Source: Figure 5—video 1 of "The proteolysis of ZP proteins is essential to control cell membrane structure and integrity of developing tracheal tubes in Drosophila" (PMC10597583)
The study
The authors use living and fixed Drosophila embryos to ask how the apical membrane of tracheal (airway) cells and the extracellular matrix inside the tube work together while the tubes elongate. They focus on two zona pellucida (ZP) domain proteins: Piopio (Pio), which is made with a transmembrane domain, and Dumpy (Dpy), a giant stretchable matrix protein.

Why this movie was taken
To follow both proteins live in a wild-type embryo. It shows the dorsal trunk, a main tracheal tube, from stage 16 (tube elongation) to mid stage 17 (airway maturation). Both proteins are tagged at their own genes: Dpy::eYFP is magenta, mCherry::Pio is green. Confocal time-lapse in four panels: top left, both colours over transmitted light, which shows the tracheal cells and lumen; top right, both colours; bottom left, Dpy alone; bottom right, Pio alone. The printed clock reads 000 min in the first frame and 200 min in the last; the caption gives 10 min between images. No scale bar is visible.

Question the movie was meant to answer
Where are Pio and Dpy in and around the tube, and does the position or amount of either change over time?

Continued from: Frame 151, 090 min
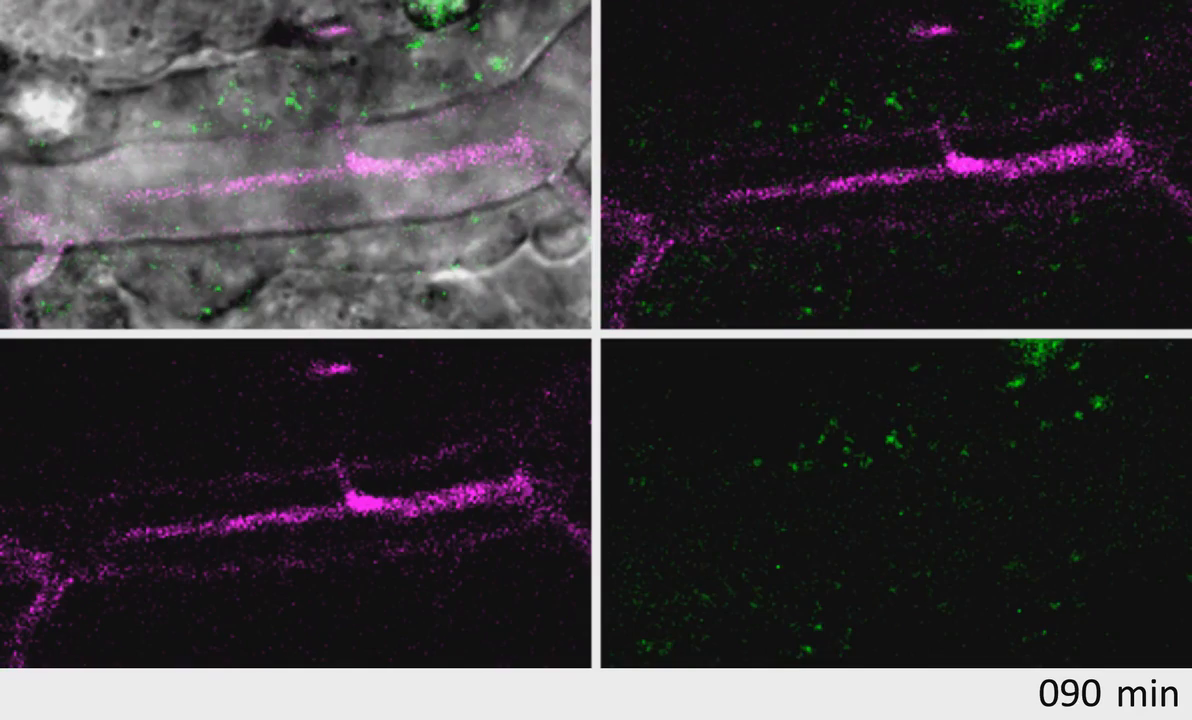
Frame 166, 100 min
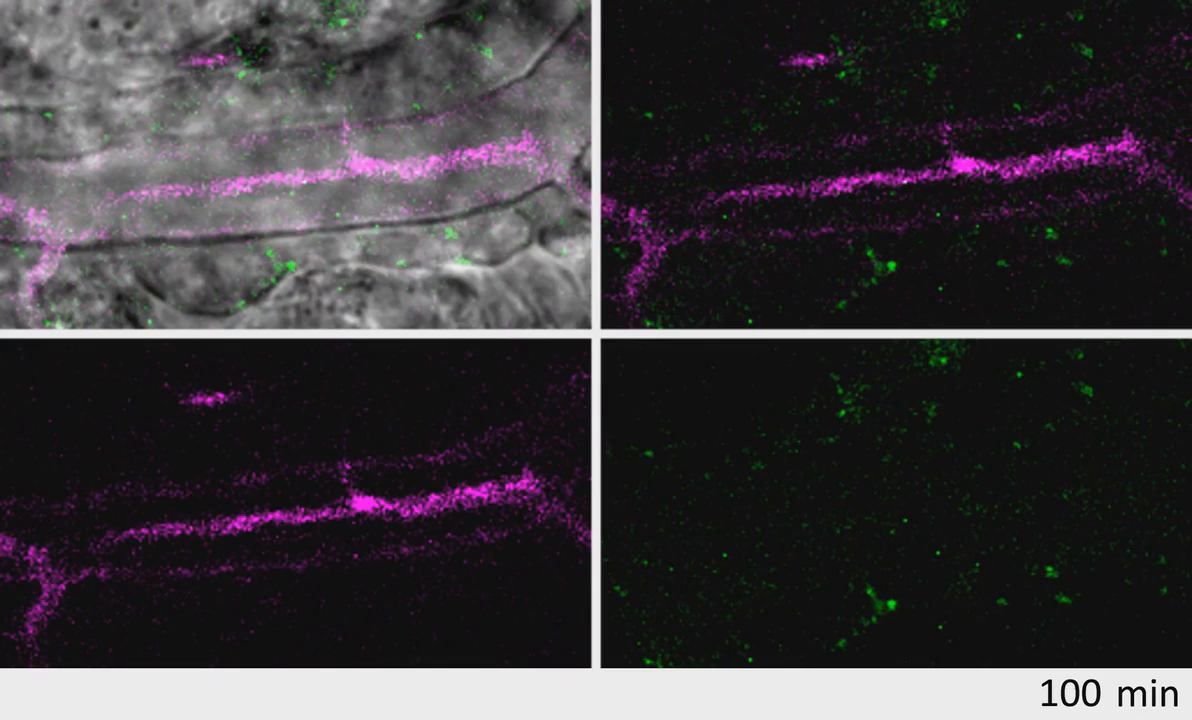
The Dpy matrix in the trunk stays anchored while the tissue around it moves. The knot is slightly smaller, but the strand from it still reaches the same apical surface, and the core remains continuous and looks somewhat denser toward the far side branch. Both apical layers persist. The outlying Dpy patch, in contrast, has slid well along the tube's axis relative to the strand, so it is not the strand's own continuation. That says nothing against a narrower branch leaving the trunk at the strand, which stays the better reading because a faint line crossed the apical surface here at 40 and 60 min.

The row of Pio puncta on one side of the tube has dispersed, and a branched cluster now lies across the lumen, along the edge of a rounded structure just outside the tube, so it may not be tracheal. The large outlying Pio-channel patch has mostly gone, which fits moving non-tracheal tissue. Fine Pio specks in the lumen are still sparse, though slightly more frequent than in tissue far from the tube. They gather over the Dpy core, where leakage of the much stronger Dpy signal into the Pio channel cannot be excluded. There is no gas.

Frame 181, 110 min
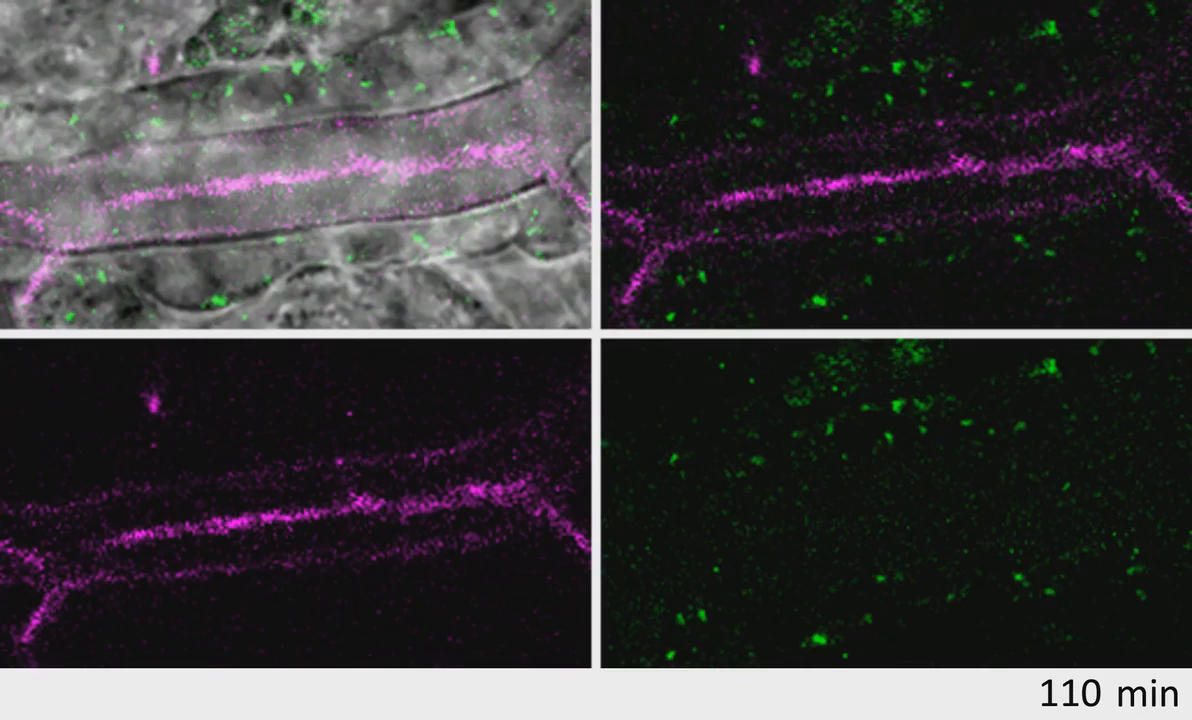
The trunk's Dpy matrix remains one network, with the core running between two side branches and a thin layer along each apical surface. The knot is again a slight thickening and the strand is not visible, but a small Dpy spot remains in the apical layer about where the strand met it. This is probably where the strand crosses the apical surface. Both lumen edges are sharper and the apical layers more continuous, so a section through the middle of the tube that misses the strand is likelier than detachment. Sparse Dpy specks between core and wall are roughly twice as dense as at 100 min, perhaps a little matrix coming loose. The outlying Dpy patch has moved farther along the tube axis and become compact, supporting separate, moving tissue.

Pio puncta are more numerous in the cell layer beside the strand-side apical surface, and the speckled patch on the dark, rounded body outside the tube has returned. The puncta could reflect renewed vesicle traffic, but similar rises have reversed before. Fine Pio specks have increased sharply and are denser in the lumen than in the adjoining cells. Background specks have risen too, so part of this is noise, but the excess in the lumen suggests that the cells have begun to release Pio. Pio forms no apical line, and there is no gas.

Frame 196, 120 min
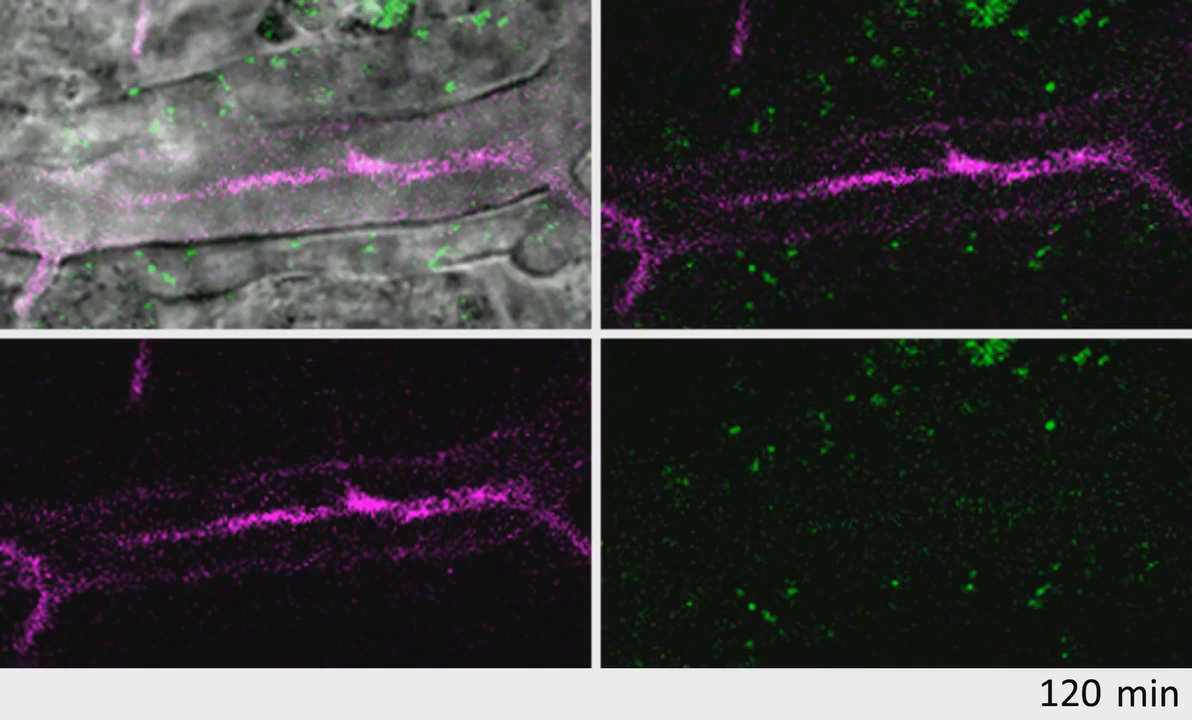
The trunk's Dpy core remains cohesive. Its knot is again a dense wedge with a short stub pointing toward the apical surface, so the flattening at 110 min was not matrix loss. The core is fainter toward one end and the apical layers look more diffuse, but one lumen edge has also blurred, so a shifted section explains this better than breakdown. At the branch on that side, Dpy bends continuously from the neighbouring stretch of trunk matrix into the branch. A few Dpy specks line up beyond the apical layer opposite the stub, again hinting at a side branch there.

The outlying Dpy patch now appears as a narrow strand. It may therefore be matrix in another tracheal branch that slides past, rather than unrelated tissue as I suggested.

Pio puncta have shifted between the cell layers, with fewer beside the strand-side surface and more beside the opposite one. The fine Pio signal in the lumen has grown again and clearly exceeds that in the adjoining cells and the tissue beyond. A second rise makes release of Pio into the luminal liquid likely, while the Dpy core is still intact. No gas has appeared.

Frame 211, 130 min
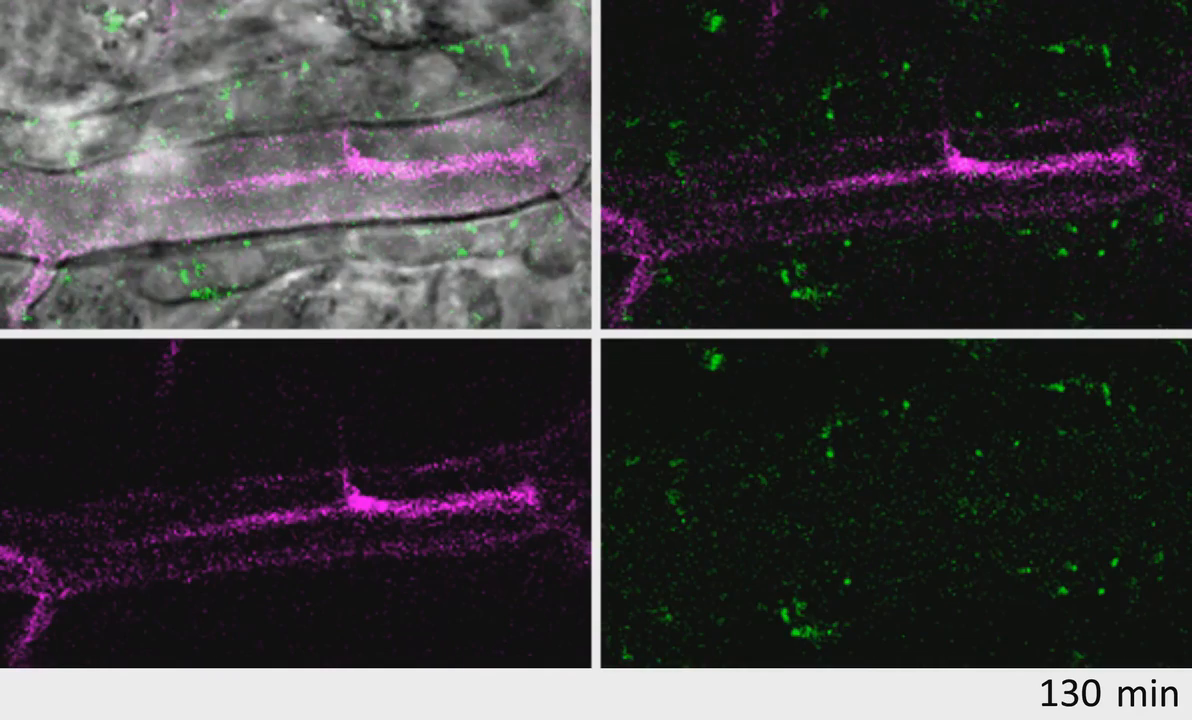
The Dpy strand now clearly continues beyond the lumen: it rises from the dense knot, crosses the apical layer and carries on as a faint, straight line into the cell layer, for about half a tube diameter. Its return at the same site favours matrix entering a narrow side branch, although no open branch lumen is visible there. The core beyond the knot is compact and even, and both apical Dpy layers are clearer along sharper lumen edges, which fits a better-centred section. At the same time, the space between core and wall holds about three times as much faint, dispersed Dpy as at 100 min. A little matrix is probably already coming loose while the core stands, although fresh secretion could look the same.

Pio puncta have regrouped, with a bright cluster near the outer, basal side of the cell layer opposite the strand, so it is unlikely to mark apical delivery. Fine Pio signal in the lumen stays well above that in tissue far from the tube and slightly above that in the adjoining cells, which supports continuing release. Pio forms no continuous apical line, and the lumen remains free of gas.

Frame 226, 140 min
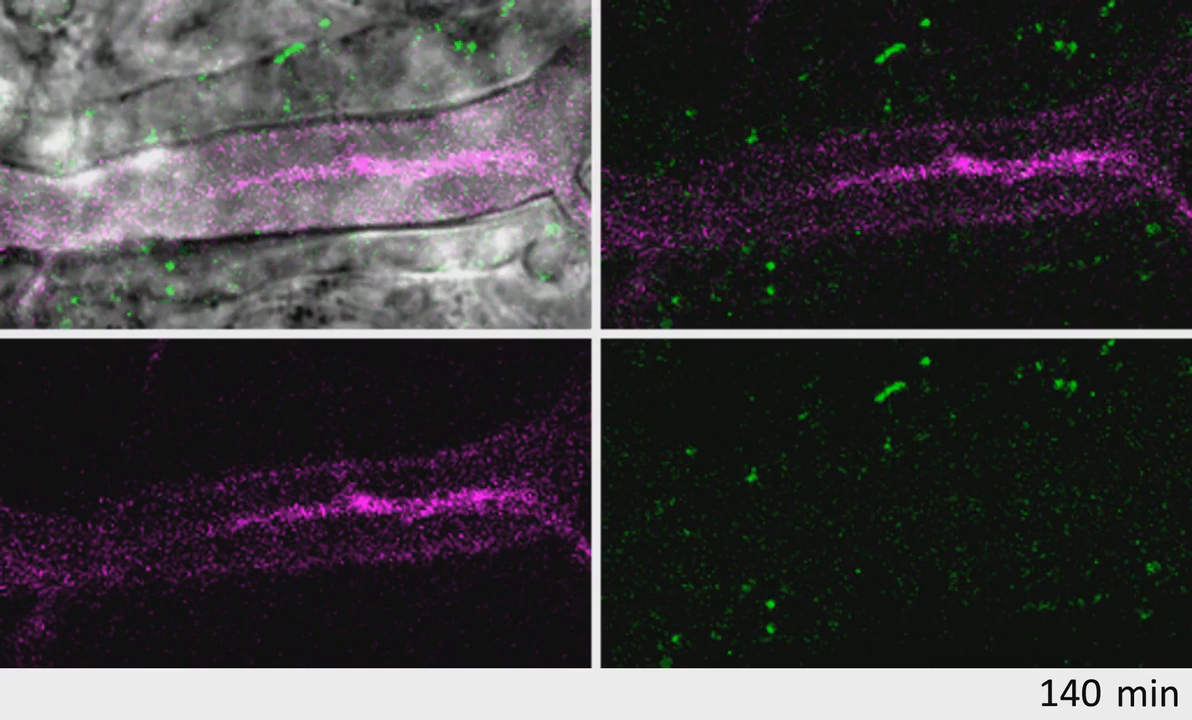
The Dpy matrix is loosening: a grainy Dpy haze, growing since about 110 min, now fills much of the space between core and wall, while the core has faded mainly along the stretch toward one end. The knot is only slightly dimmer, and the core beyond it is hardly changed. Both apical layers still stand above the haze, by about half again. Both lumen edges stay sharp, so defocus explains this less well than it did earlier changes. Dpy is probably being released from the core and apical matrix, perhaps by proteolysis; in other work, the membrane protease Notopleural is needed to degrade luminal Dpy (PMC6331135). The strand is reduced to a short stub. A section skimming the core could contribute, so the haze needs to persist.

The side branch at one end also shows weaker Dpy, while the far branch keeps a bright patch. Fine Pio signal in the lumen remains well above that in distant tissue and modestly above that in the adjoining cells, so Pio release accompanies the loosening. Bright Pio puncta have regrouped outside the lumen, including a rod-shaped cluster well away from the apical surface. The lumen keeps its diameter and shows no gas.

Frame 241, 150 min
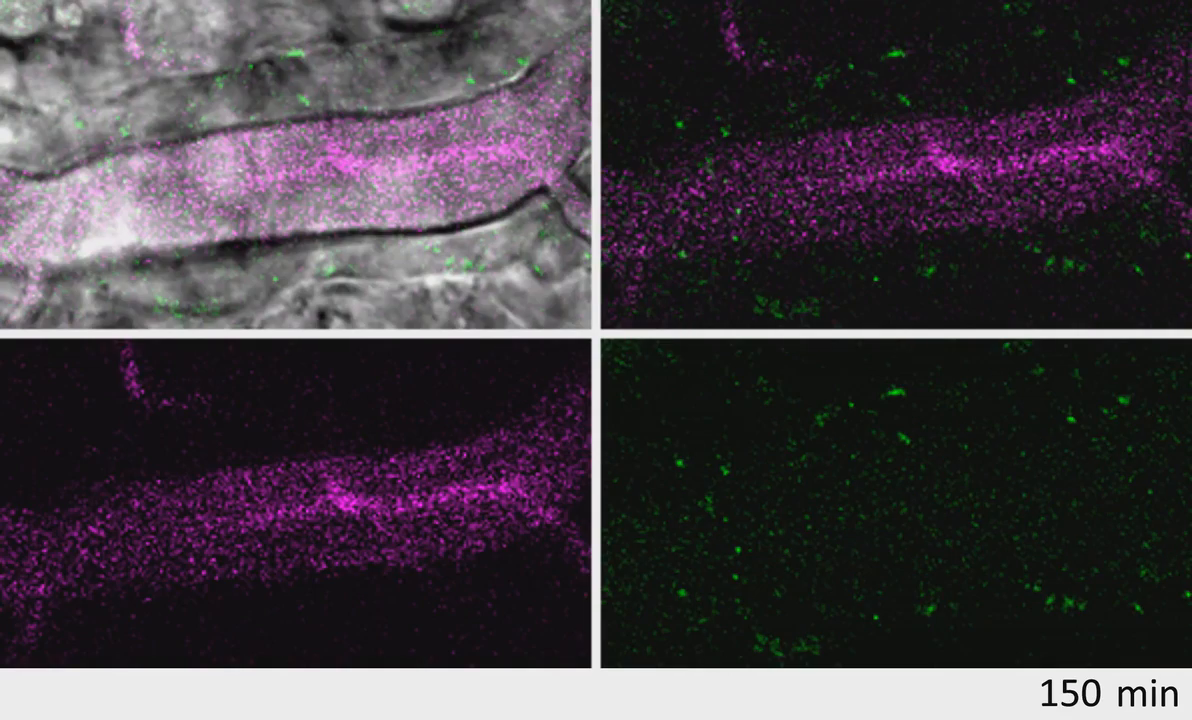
The Dpy matrix is coming apart: the haze has nearly doubled in ten minutes and fills the lumen almost from wall to wall, and the apical layers are merging into it. The core has lost roughly a third of its brightness above the haze around and beyond the knot, yet the knot and that stretch still stand about three times brighter than the haze. Disassembly is therefore under way but incomplete. Both lumen edges remain sharp, so I now favour real release over a section skimming the core. The haze gains more signal than the visible core loses, and the lumen as a whole is about a third brighter. Cleaved or detached Dpy probably spreads in from the core, the apical layers and matrix outside this section, and fresh secretion could add to it. Dpy stops at the wall, so there is no visible sign yet of uptake by the tracheal cells.

The outlying Dpy strand is brighter and bent, again consistent with a separate branch moving into the section.

Pio puncta are mostly dimmer, with loose clusters in the tissue beside the tube. Fine Pio signal, in contrast, is clearly enriched in the lumen over both the adjoining cells and distant tissue, so Pio is in the luminal liquid as Dpy disperses. The lumen keeps its diameter and shows no gas.

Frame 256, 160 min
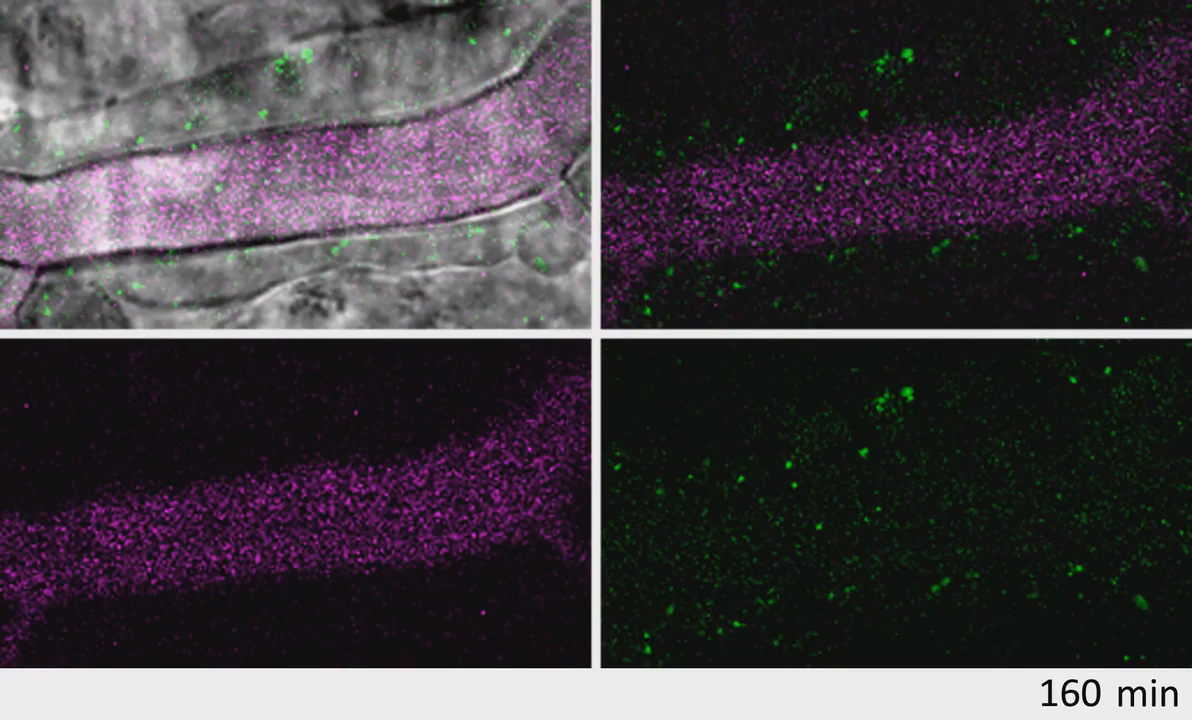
The Dpy core has lost its visible structure: knot, stub and central band are all gone, and Dpy now fills the lumen evenly from wall to wall. Because both lumen edges are sharp and the section still cuts through the tube's interior, this supports real disassembly, and a section missing the core would not easily explain such even filling. Dpy is probably now in soluble or finely fragmented pieces that diffuse along the tube, perhaps after proteolysis cut its links to itself and to the apical matrix. The same haze enters the side branch at one end, so the released material seems to share one continuous fluid space. It still stops at the apical surface, and no Dpy puncta appear in the tracheal cells, so clearance is not yet visible. The outlying strand has disappeared, most likely because the section shifted.

Pio puncta remain in the cell layers, including a bright cluster farther from the lumen. Fine Pio signal in the lumen is at its strongest so far and remains above that in the adjoining cells, although specks have also increased outside the tube. It is spread across the lumen like the dispersed Dpy. There is no gas.

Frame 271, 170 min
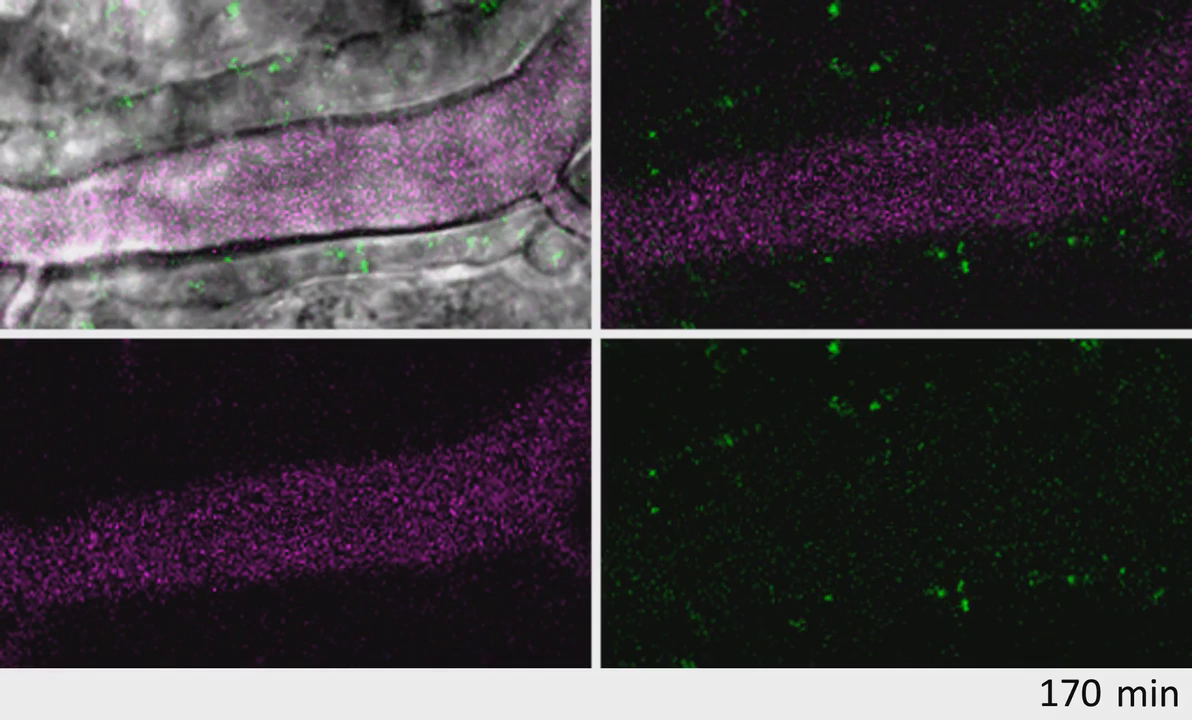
Dpy stays dispersed and has not rebuilt a core: it still fills the trunk from wall to wall, now with a finer, slightly dimmer grain. A third frame in this state, with both lumen edges sharp, strengthens the case that the cohesive matrix came apart at 140–160 min and that its pieces now spread through the luminal liquid. The dimming, about a sixth, could mean that clearance is starting, but no Dpy puncta appear in the tracheal cells to show uptake. Bleaching or a shifted section could produce the same drop. Dpy has faded more in the side branch at one end, whose open lumen is now sharply outlined, while the branch at the other end still holds some.

Pio puncta have regrouped, with a cluster and a loose row in the cell layer just outside one apical surface, which fits continuing vesicle traffic. Fine Pio signal in the lumen is weaker than at 160 min but still exceeds that in the adjoining cells and beyond, so released Pio remains there. Dpy signal throughout the trunk indicates that it is still liquid-filled.

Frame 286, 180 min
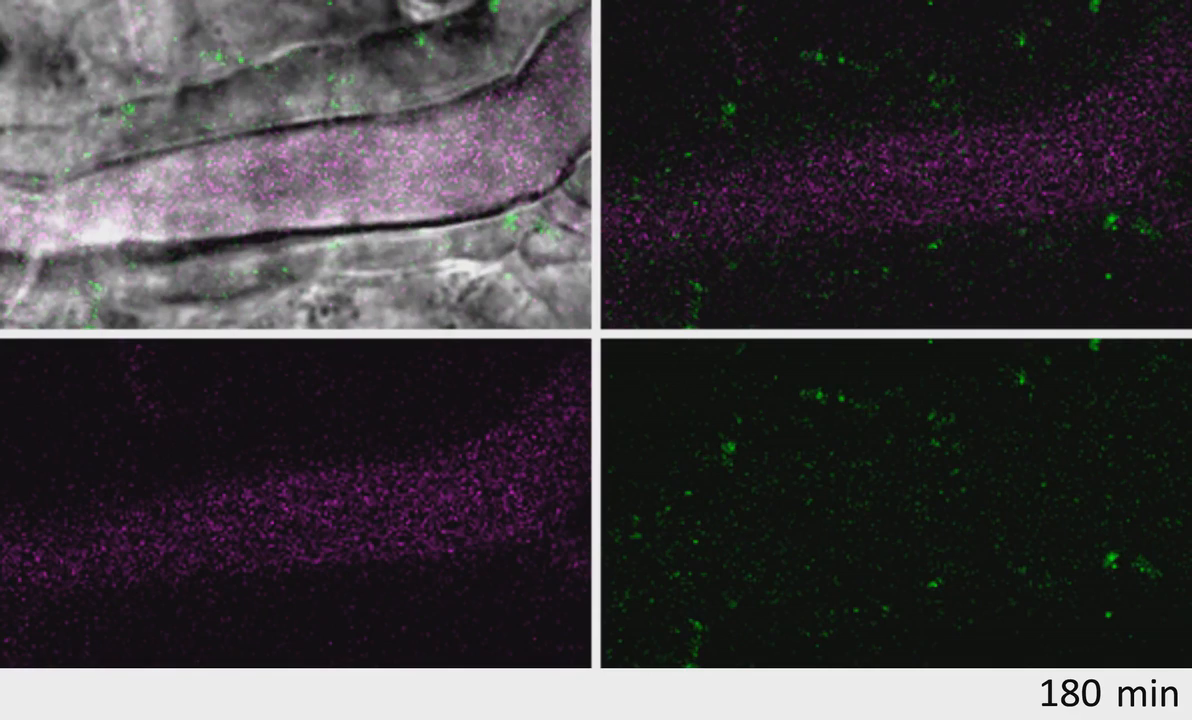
The tracheal lumen is losing Dpy: the dispersed signal still reaches from wall to wall but is about 30% dimmer than at 170 min, most of all toward one end of the trunk. A second successive drop makes the start of clearance likelier than a chance fluctuation. Bleaching explains it less well, because the faint Dpy strand in the tissue outside the trunk has not dimmed and is, if anything, clearer, although a shift in section could affect both. In other work, tracheal cells endocytose luminal proteins at this stage (PMC10564452). Here no Dpy puncta appear in the cells, so uptake, further degradation and spread along the tube all remain possible.

Pio puncta have regrouped again, with a bright cluster just outside the apical surface near the far side branch and others farther into the tissue. Fine Pio signal in the lumen remains above that in distant tissue but now barely exceeds that in the adjoining cells, so its luminal excess is shrinking as Dpy declines. The lumen keeps its diameter and shows no gas, so Dpy loss is under way while the tube is still liquid-filled.

